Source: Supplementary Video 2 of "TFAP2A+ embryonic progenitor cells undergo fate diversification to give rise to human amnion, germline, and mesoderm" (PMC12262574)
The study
The authors plate single human pluripotent stem cells at low density on Geltrex and, about 3 h later, change to E8 medium containing 4% Geltrex as an overlay, with no added BMP (a 2D model called GiMO). They follow differentiation over three days by live imaging, immunofluorescence and single-cell RNA sequencing.

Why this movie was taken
To view BMP responsiveness in living cells. The cells are FUCS1 human iPSCs (WTC-11 background), a clonal line expressing Citrine-tagged SMAD1 from the constitutive human Ubiquitin-C promoter. Green is Citrine-SMAD1; movement of the fusion protein into the nucleus reports SMAD1 signalling. No inhibitor treatment is mentioned for this movie. Single panel, spinning disk confocal, 10x objective, 15 z planes merged, 20 min interval. The printed clock runs from 04:00:00 to 52:00:00, apparently hours after overlay. No scale bar is visible in the two frames seen.

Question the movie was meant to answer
Where in the cells is SMAD1 after the overlay, and does its location differ between cells or change over time?

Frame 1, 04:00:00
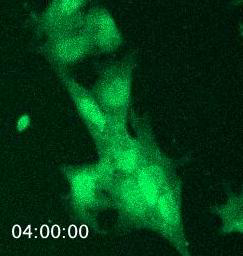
These human iPSCs carry a running readout of BMP signalling: each makes Citrine-SMAD1 from a constitutive promoter, so the informative variable is where the protein sits rather than how much there is. In general, BMP ligands bring together type I and type II receptors, which phosphorylate SMAD1 at its C-terminus; it then binds SMAD4, accumulates in the nucleus and regulates targets such as the ID genes. Without that input, SMAD1 keeps shuttling and lies more evenly across nucleus and cytoplasm. No BMP was added here, so any response would have to come from ligand the cells make or that the Geltrex supplies, and the movie asks which cells respond and for how long.

At 4 h the cells form a loose, spread group with tapering protrusions and open gaps, rather than a compact epithelial colony. Citrine-SMAD1 is already concentrated in the nuclei of most of them, over a clear cytoplasmic pool. The contrast varies: an elongated cell along one edge has a sharply defined nucleus, while neighbours look more diffuse. This suggests early, uneven pathway activity, but there is no pre-overlay frame for comparison, and merging z planes brightens thick nuclear regions. The small, bright isolated body is probably a rounded or dying cell.

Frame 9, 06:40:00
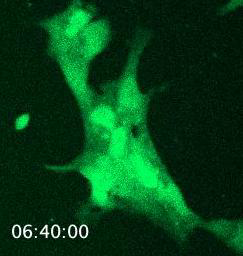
The cells are pulling together into a more cohesive group while SMAD1 stays enriched in many of their nuclei. A gap in the lower part of the group closes by about 05:20, a spread cell in the upper part narrows its broad edge into a thin process, and a neighbouring cell connects through a slender bridge. At the lower flank, a cell extends a long protrusion, then draws in its body between 06:20 and 06:40, leaving a thin fibre. Actomyosin tension and cadherin contacts probably drive this; washout of ROCK inhibitor, commonly used for single-cell plating, could contribute.

BMP signalling probably persists unevenly. A central cell's nucleus becomes more distinct by 05:20, and the formerly elongated edge nucleus rounds up but keeps its Citrine-SMAD1, whereas the bridging cell above and one low in the group look diffuse. Cytoplasmic signal also rises, so the overall brightening more likely reflects thicker, overlapping cells or more fusion protein than stronger signalling.

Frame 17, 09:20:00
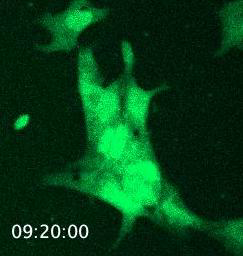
The group gathers most of its cells but loses one: cohesion is being built by remodelling contacts. Between 07:00 and 07:40 the two upper cells part. One follows the bridging cell toward the main group and lies along its flank by 09:20, while its former partner stays behind, spread and largely detached. The upper right cell holds a flattened foot until 08:20, then loses it and shortens its process by 09:20, as expected if adhesions release and actomyosin reels in the tail. New protrusions still form along the lower edge, so the cells remain motile.

SMAD1 stays nuclear in the cell left behind, over a dim cytoplasm, so close packing is not needed to maintain this enrichment. Ligand could still reach it by diffusion or from the Geltrex. The bridging cell, diffuse earlier, now shows a recognisable but weakly enriched nucleus, perhaps reflecting a modest response or just a change in shape. Central nuclei remain strongest, although crowding there adds overlapping signal.

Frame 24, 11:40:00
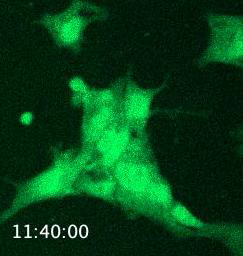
The cells are swapping positions inside a group that holds together, so cohesion has not made them stationary. By 10:40 the group's lower foot has withdrawn and its upper processes have shortened. Between 10:40 and 11:40 a cell at the lower left carries its nucleus outward behind a lengthening protrusion and separates partly from its neighbour, opening a small gap. A gap on the opposite lower flank opens at 10:00 and is closed by 10:40. Renewed protrusion, contractility and contact turnover probably drive this. The rounded knob at the upper left corner, new at 11:40, could be a bleb or a retracting edge.

Citrine-SMAD1 remains nuclear in the detached cell and in the outgoing one, so neither isolation nor movement has visibly ended the response. The strong central signal separates by 09:40 into a rounded nucleus and a slender one, which meet again by 11:20. Its earlier strength was therefore probably partly overlap, and the changing brightness there cannot be read as changing BMP signalling.

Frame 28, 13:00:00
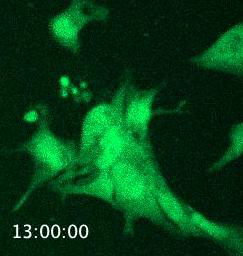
The cells keep changing polarity while SMAD1 stays nuclear. The outgoing lower-left cell redirects itself: by 12:00 it spreads a broad new front on its upper side, its nucleus follows by 13:00, and its former leading protrusion thins into a tail whose tip withdraws after 12:40. Probably Rac-driven actin assembly built the new front while myosin retracted the old one. Strands still tether it to the group. Two slender nuclei meanwhile shift outward in single file along the group's lower-right arm.

The upper-left knob breaks into small rounded bodies that separate by 12:40 and scatter by 13:00. That weakens the retracting-edge reading and favours shed blebs or apoptotic fragments. The cell beneath them stays intact and then rounds its upper edge, so their source is unclear.

Citrine-SMAD1 remains enriched in the redirected and detached cells' nuclei, consistent with sustained BMP signalling despite shape change. The central nuclei separate and overlap again, so brightness there remains uninformative.

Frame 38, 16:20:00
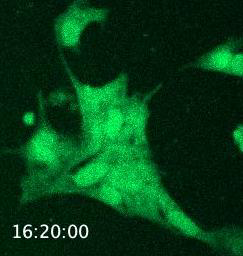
The cells contract and respread, then remake contacts at a distance. At 13:20 the upper-left cell and its neighbours pull into separate rounded bodies along that edge, and by 13:40 they have flattened back. A burst of actomyosin contraction would explain this; a division is possible, but no daughters can be followed. The upper-left cell then draws out a thin process that reaches the detached cell by 16:20. A strand joins the upper-right flank to one neighbour by 14:20 but has broken by 16:20. Another neighbour's long protrusion still touches the flank at 16:00, yet by 16:20 it has withdrawn to a rounded body at the field's edge. At the lower left, the tail gives way to a broad, thin sheet with a smooth concave margin, as expected where contractile actin spans anchored corners.

The fragments touch the advancing edge, then dim and largely disappear. Engulfment is possible, but drift out of focus or breakdown would look similar.

Citrine-SMAD1 is nuclear in at least two central cells, whose nuclei now lie apart, so earlier overlap did not create all of that signal. The upper-right nucleus loses contrast after 14:40, perhaps from weaker BMP signalling or from flattening. Nuclear signal in the upper neighbour appears as its nucleus enters view, so it does not show new activation.

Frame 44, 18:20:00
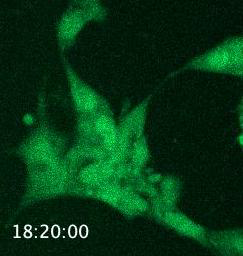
The group is loosening from within as one cell rounds up. A small gap opens on the right flank by 17:40. At 18:00 a large, smooth cell stands out below it with nearly even Citrine-SMAD1, and by 18:20 small bodies and dark spaces lie there, with a new lobe outside the old margin. Mitotic rounding would spread SMAD1 evenly after nuclear envelope breakdown, but the small bodies favour apoptotic blebbing. No separating daughters are clear, so the cell's fate is unresolved. At the field's edge, the neighbour that withdrew its protrusion has become a cluster of small bright bodies from 16:40, so it probably died by apoptosis.

Around the rounded cell, the upper cells separate along a deepening cleft. The left one tapers into its process, and the right one re-establishes a strand to its neighbour by 17:40 that now holds, probably under actomyosin tension.

Citrine-SMAD1 stays nuclear in the upper-left cells, the central nucleus and the lower-right arm, so response outlasts this remodelling. The lower-left nucleus blurs into its cytoplasm, perhaps through SMAD1 export, although flattening or a focus shift could contribute, as the whole group dims.

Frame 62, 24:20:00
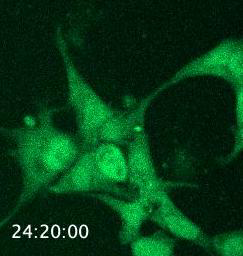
Two cells die while the survivors contract, respread and separate into cells with different SMAD1 localisation. The detached upper-left cell rounds up by 19:00 and breaks into rounded bodies by 19:20, and the cell that rounded on the right flank becomes a compact body outside the group, then fragments and dims by 21:20. This favours apoptosis and extrusion over mitosis. The detached cell had nuclear SMAD1 earlier, so the response did not guarantee survival; poor contact may have contributed. Fragments among the flank cells mostly vanish by 23:20, perhaps through engulfment.

At 22:00 the flank cells pull back and the upper-right strand parts; by 22:40 a cell again fills the flank and the strand has re-formed, thickening into a firm bridge. A cell body moves out along a new lower protrusion, and clefts open between central cells.

Citrine-SMAD1 concentrates in one central cell by 23:20, but from 24:00 that cell is a smooth, detached-looking oval with signal throughout except for dark patches. This fits mitotic rounding: nuclear envelope breakdown releases SMAD1 and condensed chromosomes would displace it, so brightness there does not report a stronger response. The lower-left nucleus regains contrast, so its earlier blurring was not lasting loss. The upper-left and right-flank cells look more even, suggesting uneven BMP signalling, although reduced overlap also makes nuclei clearer.

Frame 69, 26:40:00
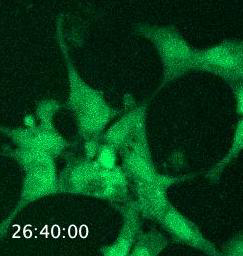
Two cells divide in turn, each briefly erasing its SMAD1 readout. The rounded central cell gives way to two similar bodies at 24:40, which stay paired until 26:20, as expected of daughters. In the lower-left cell, the Citrine-SMAD1-rich nucleus loses definition by 25:00, the cell rounds up with nearly even signal by 25:20, and two daughters lie side by side by 26:00 and respread by 26:40. Its one darker patch already lay in the cytoplasm beside the nucleus before rounding, so it is more likely a vacuole than condensed chromosomes. Nuclear envelope breakdown would disperse SMAD1 whether or not BMP signalling continued, and neither lower-left daughter shows clear nuclear enrichment yet.

By 26:40 one central body is compact and very bright beside a small fragment, suggesting that one daughter is dying, while the other merges visually with its neighbours.

Meanwhile a cell body moves out along the upper-right bridge, and the neighbour's lower process joins the group's side spur by 26:00, enclosing the gap. SMAD1 enrichment persists most plausibly in the lower-right arm and the upper-right neighbour.

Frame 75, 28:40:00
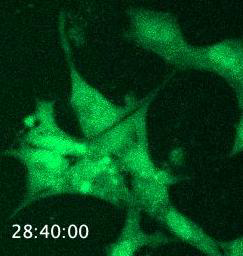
The two lower-left daughters settle beside each other while the group loses tension-bearing links to its neighbours. From 27:20 a dark cleft separates two elongated bodies that are probably the daughters, and by 28:40 the upper one reaches the centre of the group. Both brighten, but the signal fills broad streaks without a clear nuclear outline. SMAD1 may be returning to the re-formed nuclei, though narrowing and thickening of the cells could explain it.

The compact central body, probably one daughter of the central division, is lost by 27:00, and small bright bodies appear among nearby cells from 27:20. This fits apoptotic fragmentation, perhaps with uptake by neighbours, although a brief merging with an adjacent cell at 27:00 leaves its fate uncertain.

The lower right link breaks by 27:00 and the neighbour's process recoils, while the upper-right bridge thins to a strand as its cell body spreads outward. Citrine-SMAD1 stays nuclear in the lower-right arm and upper-right neighbour, so weaker contact has not visibly ended their response.

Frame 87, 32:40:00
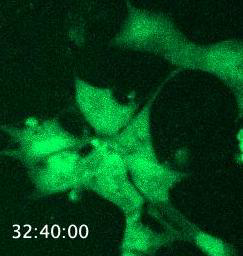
Both daughters of the lower-left division again hold Citrine-SMAD1 in compact, nucleus-like regions, so the division probably interrupted the readout without ending the response. The upper daughter draws back from the group's centre by 29:20; the two bright regions blur together at 30:40 and 32:00, but by 32:40 a cleft separates them, each within dimmer cytoplasm. Continuing BMP input would explain this, although thickness still contributes. The upper-left cell differs: its long process withdraws until its end is blunt, yet its SMAD1 stays nearly even, so compaction alone need not create a nuclear signal.

In the lower-right arm, the SMAD1-rich nucleus moves outward while the cell's rear thins into strands, as expected from migration under tension. A cleft opens between central cells by 32:40, while the lower neighbour thickens its link to the group. The upper-right neighbour's nucleus loses contrast, from weaker signalling, flattening or focus.

A small bright body leaves the lower margin by 30:00, favouring expulsion over engulfment for that fragment.

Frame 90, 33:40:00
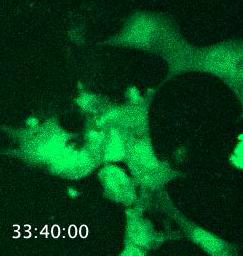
Two cells round up almost together, and the central one very probably divides. By 33:00 it has become a smooth oval with nearly even Citrine-SMAD1, as expected once the nuclear envelope opens. It is waisted by 33:20, and a dark cleft separates two bodies by 33:40, fitting cytokinesis. The upper-left cell forms a smooth sphere at 33:00, then gives rise to several unequal bodies. Division with blebbing daughters is possible, but so is apoptosis.

In both cells, loss of the nuclear compartment could even out SMAD1 without any loss of BMP signalling. The upper-left cell's blunt shape at 32:40 may therefore have been an early step toward rounding, which weakens my inference about compaction and SMAD1 location.

The earlier daughters draw together until their bright regions merge, so their nuclei can no longer be judged separately. SMAD1 stays nuclear in the lower-right arm, and two nuclei in the upper-right neighbours regain some contrast, so the earlier dimming there was not lasting loss.

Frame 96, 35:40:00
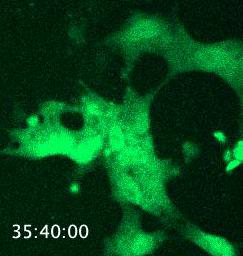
The central division ends with both daughters flattening back into the sheet. The cleft between them is closing by 34:00 and mostly gone by 34:20, as the lower daughter loses its smooth rounded outline. By 35:20 that daughter shows an oval, nucleus-like region only modestly brighter than its surroundings. SMAD1 may be re-entering the nucleus, but enrichment remains weak, perhaps because the cell is flattening or BMP input is low.

The upper-left bodies turn granular by 34:20 and shrink, and a separate body nearby disappears by 35:20. This favours apoptotic fragmentation over the division I left open; uptake by neighbours or loss from focus could explain the disappearance. At the field's edge beside the large gap, another cluster of very bright, compact bodies sheds a piece into the gap from 34:40. These are probably remains of a further dead cell, and their brightness reflects compaction rather than SMAD1 signalling.

The surviving upper cells and the bridging neighbour join through a thin process by 35:40, enclosing a new gap, probably by protrusion and fresh adhesion. In the earlier daughters, bright regions separate by 35:00, fuse at 35:20 and part again, so overlap still confounds their SMAD1 readout. The lower-right arm keeps its nuclear SMAD1 as that nucleus moves outward.

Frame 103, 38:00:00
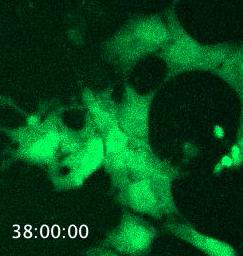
SMAD1 localisation is becoming easier to read because the cells are spreading apart, and several nuclei now clearly stand out. The earlier daughters' bright regions separate by 36:00 and remain distinct to 38:00, each within dimmer cytoplasm, which strengthens the case that both retain BMP signalling after division. In the lower part of the group, probably in the recently divided central daughter, a nucleus weakly defined at 35:40 sharpens by 37:20. SMAD1 re-import under continuing receptor input would explain this, although rounding of the nucleus could add contrast.

From 36:00, the daughter nearer the group's centre extends a sheet downward, probably by actin-driven protrusion. Its tip meets the small bright body outside the margin, which joins the edge by 36:20 and later blends in. Contact is clear; engulfment is only possible.

The lower neighbour loses its broad link and becomes more compact, yet its SMAD1 stays nuclear, as in the lower-right arm. A narrow cleft separates the two upper neighbours by 38:00.

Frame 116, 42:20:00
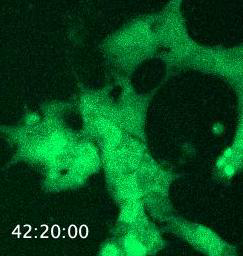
The lower neighbour rejoins the group while one of the upper cells probably divides. The neighbour approaches across the cleft from 38:40 with its SMAD1-rich, nucleus-like region leading, is a compact oval against the margin by 40:00, and by 41:00 a smaller bright body forms a neck into the group. Migration with renewed adhesion fits best. Other cells are arriving from below, so the two bright bodies there at 42:20 cannot be assigned as its daughters.

The upper cell beside the bridge loses its distinct nucleus and draws into a smooth oval with nearly even Citrine-SMAD1 by 38:40. At 39:00 a cleft separates two bodies where it lay, one beside the upper-left neighbour and one extending along the bridge. Cytokinesis fits best, although a broken contact between overlapping cells could look similar. The two sides touch again by 40:00, then flatten, and nuclear contrast there fades.

Central cells pack side by side with narrow dark boundaries, while a cleft deepens between them and the earlier daughters. Those daughters are distinct at 40:00, then blend again, and the inner one's bright streak becomes rounder and less sharp. Reduced SMAD1 import or a changed nuclear shape could explain this. The lower-right arm's nucleus keeps its SMAD1 while shifting back toward the group, reversing its outward drift.

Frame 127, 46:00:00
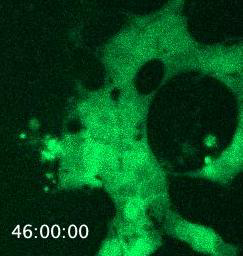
The two daughters of the lower-left division now take opposite paths: the outer one probably dies, while the inner one is absorbed into the spreading sheet. The outer daughter keeps its bright, nucleus-like Citrine-SMAD1 region until 44:40, then has withdrawn its protrusions into a compact, bright ball by 45:20 and broken into unequal bodies by 46:00. Mitotic rounding could look similar at first, but scattered fragments without paired daughters favour apoptosis, so SMAD1 enrichment again did not protect a cell. Its brightness as a ball reflects compaction, not signalling.

The cleft beside the inner daughter narrows by 44:00 and is largely closed by 44:40, probably through renewed adhesion. Central cells round briefly, one bulging into the large gap at 44:00, then flatten; division cannot be established. SMAD1 becomes more even across the centre and upper cells, from weaker signalling or flattening, but stays nuclear in the lower-right arm.

The right neighbour connects to the group by a thin strand from about 43:00, enclosing the large gap.

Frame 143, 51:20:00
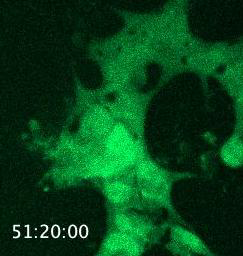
The lower-right arm cell very probably divides, and the right neighbour lets go of the group as it rounds up. The elongated arm cell shortens into a rounded body by 48:00; two rounded bodies lie end to end at 48:20, the outer one dimmer and probably out of focus, and both have settled by 48:40. Each daughter is compact and bright, so SMAD1 may be re-entering its nucleus, although thickness adds to the signal. The neighbour's strand holds through 50:20 but is broken by 51:20, leaving a tapered stub on the group and a smooth sphere with even Citrine-SMAD1. Mitotic rounding or early death would both fit, and either could even out SMAD1 without a change in BMP signalling.

An oval body on the flank at 46:40 is divided by a cleft at 47:00, through division or loss of contact, and the flank cell later wedges back in. Its oval, modestly brighter region suggests weak nuclear enrichment. The central signal condenses from about 47:40 into a patch larger than nearby nuclei, sharply angled by 50:20, so cell overlap or thickening explains it better than a SMAD1 response.

The upper cells send thin sheets into the gaps, yet their SMAD1 stays nearly even. The outer daughter's fragments dim as the cell margin spreads among them, perhaps through engulfment.

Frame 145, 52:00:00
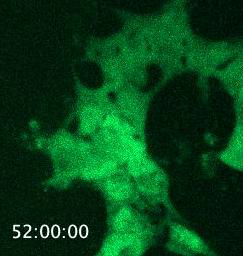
The group recoils from its broken link while the right neighbour begins spreading again. The stub left on the group is gone by 51:40, leaving a smooth margin, as expected when actomyosin pulls in an unanchored process. The neighbour's rounded end draws back, then forms a broad, pointed edge by 52:00. This weakens my early-death reading: tail retraction followed by new protrusion would explain it, and so would a division with quick respreading, which took similarly little time in the lower-left cell. Much of the cell lies outside the field, so neither can be chosen.

The sharply angled central patch broadens into a band along the large gap within 40 minutes, supporting shifting cell overlap over nuclear SMAD1. The flank cell's oval region is clearest at 51:40, then becomes angular, so its enrichment remains uncertain.

At the end, Citrine-SMAD1 is nearly even in the flat upper cells but still concentrated in compact, probably nuclear regions of the lower-right arm. BMP signalling thus probably remains uneven at 52 h, though cell thickness may exaggerate the difference.

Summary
These human iPSCs use Citrine-SMAD1 as a live indicator of BMP input. Receptor-activated SMAD1 normally binds SMAD4 and accumulates in nuclei, and it spreads more evenly when input falls. No BMP was added, so any ligand probably came from the cells or the Geltrex. At 4 h most cells in a loose group already held SMAD1 in their nuclei. From 4 to 24 h they gathered, repolarised and repeatedly made and broke contacts, and nuclear SMAD1 persisted in many cells, including a detached one. That cell fragmented by 19:20, and several others probably died before or after it. Divisions followed: a central cell at about 24:20–24:40, the lower-left cell at 25:00–26:00, very probably another central cell at 33:00–33:40 and the lower-right arm cell at about 48:20, and probably an upper cell at 38:40–39:00. Even signal during rounding is expected once the nuclear envelope opens. Several compact nuclei stood out again at 38:00. By 52 h the upper cells had joined into a flat sheet with nearly even SMAD1, while the lower-right arm kept bright, probably nuclear regions.

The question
The movie answers this partly. SMAD1 was in both compartments, with clear nuclear enrichment in most cells at 04:00 and in several at 13:00. Location differed between cells: at 28:40 and 38:00 some had distinct bright nuclei while others looked nearly even. It also changed over time, briefly around division and more broadly later: in the upper cells the brightest regions fell from about 1.8 times the typical cell signal at 29–36 h to about 1.4 times at 44–52 h, while the lower-right arm stayed near 1.8. This fits early, widespread BMP signalling that later became uneven. In other human pluripotent cultures, tagged SMAD1 stays nuclear for at least 12 h under BMP4 (PMC6234031), and a basement membrane overlay raises nuclear phospho-SMAD1/5/9 at the same BMP4 dose (PMC10326346), so a lasting, matrix-assisted response is plausible. Without a nuclear marker, pre-overlay frame or inhibitor control, and with z planes merged, flattening and overlap could explain part of the late difference, and dependence on BMP is untested.

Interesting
First, both daughters of the 25:00–26:00 division regained compact bright regions, distinct by 38:00. Continuing ligand or inherited receptor activity could restore the response. I am moderately sure of the recovery, less of its cause. A nuclear marker with lineage tracking, and BMP receptor inhibition just after division, would test it.

Second, the cell detached by 09:20 and the outer daughter of the lower-left division had apparent nuclear SMAD1 before fragmenting, by 19:20 and 46:00. BMP signalling may not protect cells, or may even favour death, but two cases cannot show a link. A caspase reporter across many tracked cells, with and without inhibitor, could.

Third, the group kept a smooth, concave margin along a large cell-free gap from 28:40 to 52:00, interrupted only briefly, as by a bulging cell at 44:00, although the far side opened and closed: a thin strand sealed it only from about 43:00 to 51:00. Contractile actin arcs or a local patch of unfavourable matrix could maintain the margin. I am confident it persisted but unsure why. Staining for actin, phospho-myosin and laminin, plus cutting its edge by laser, would separate these explanations.

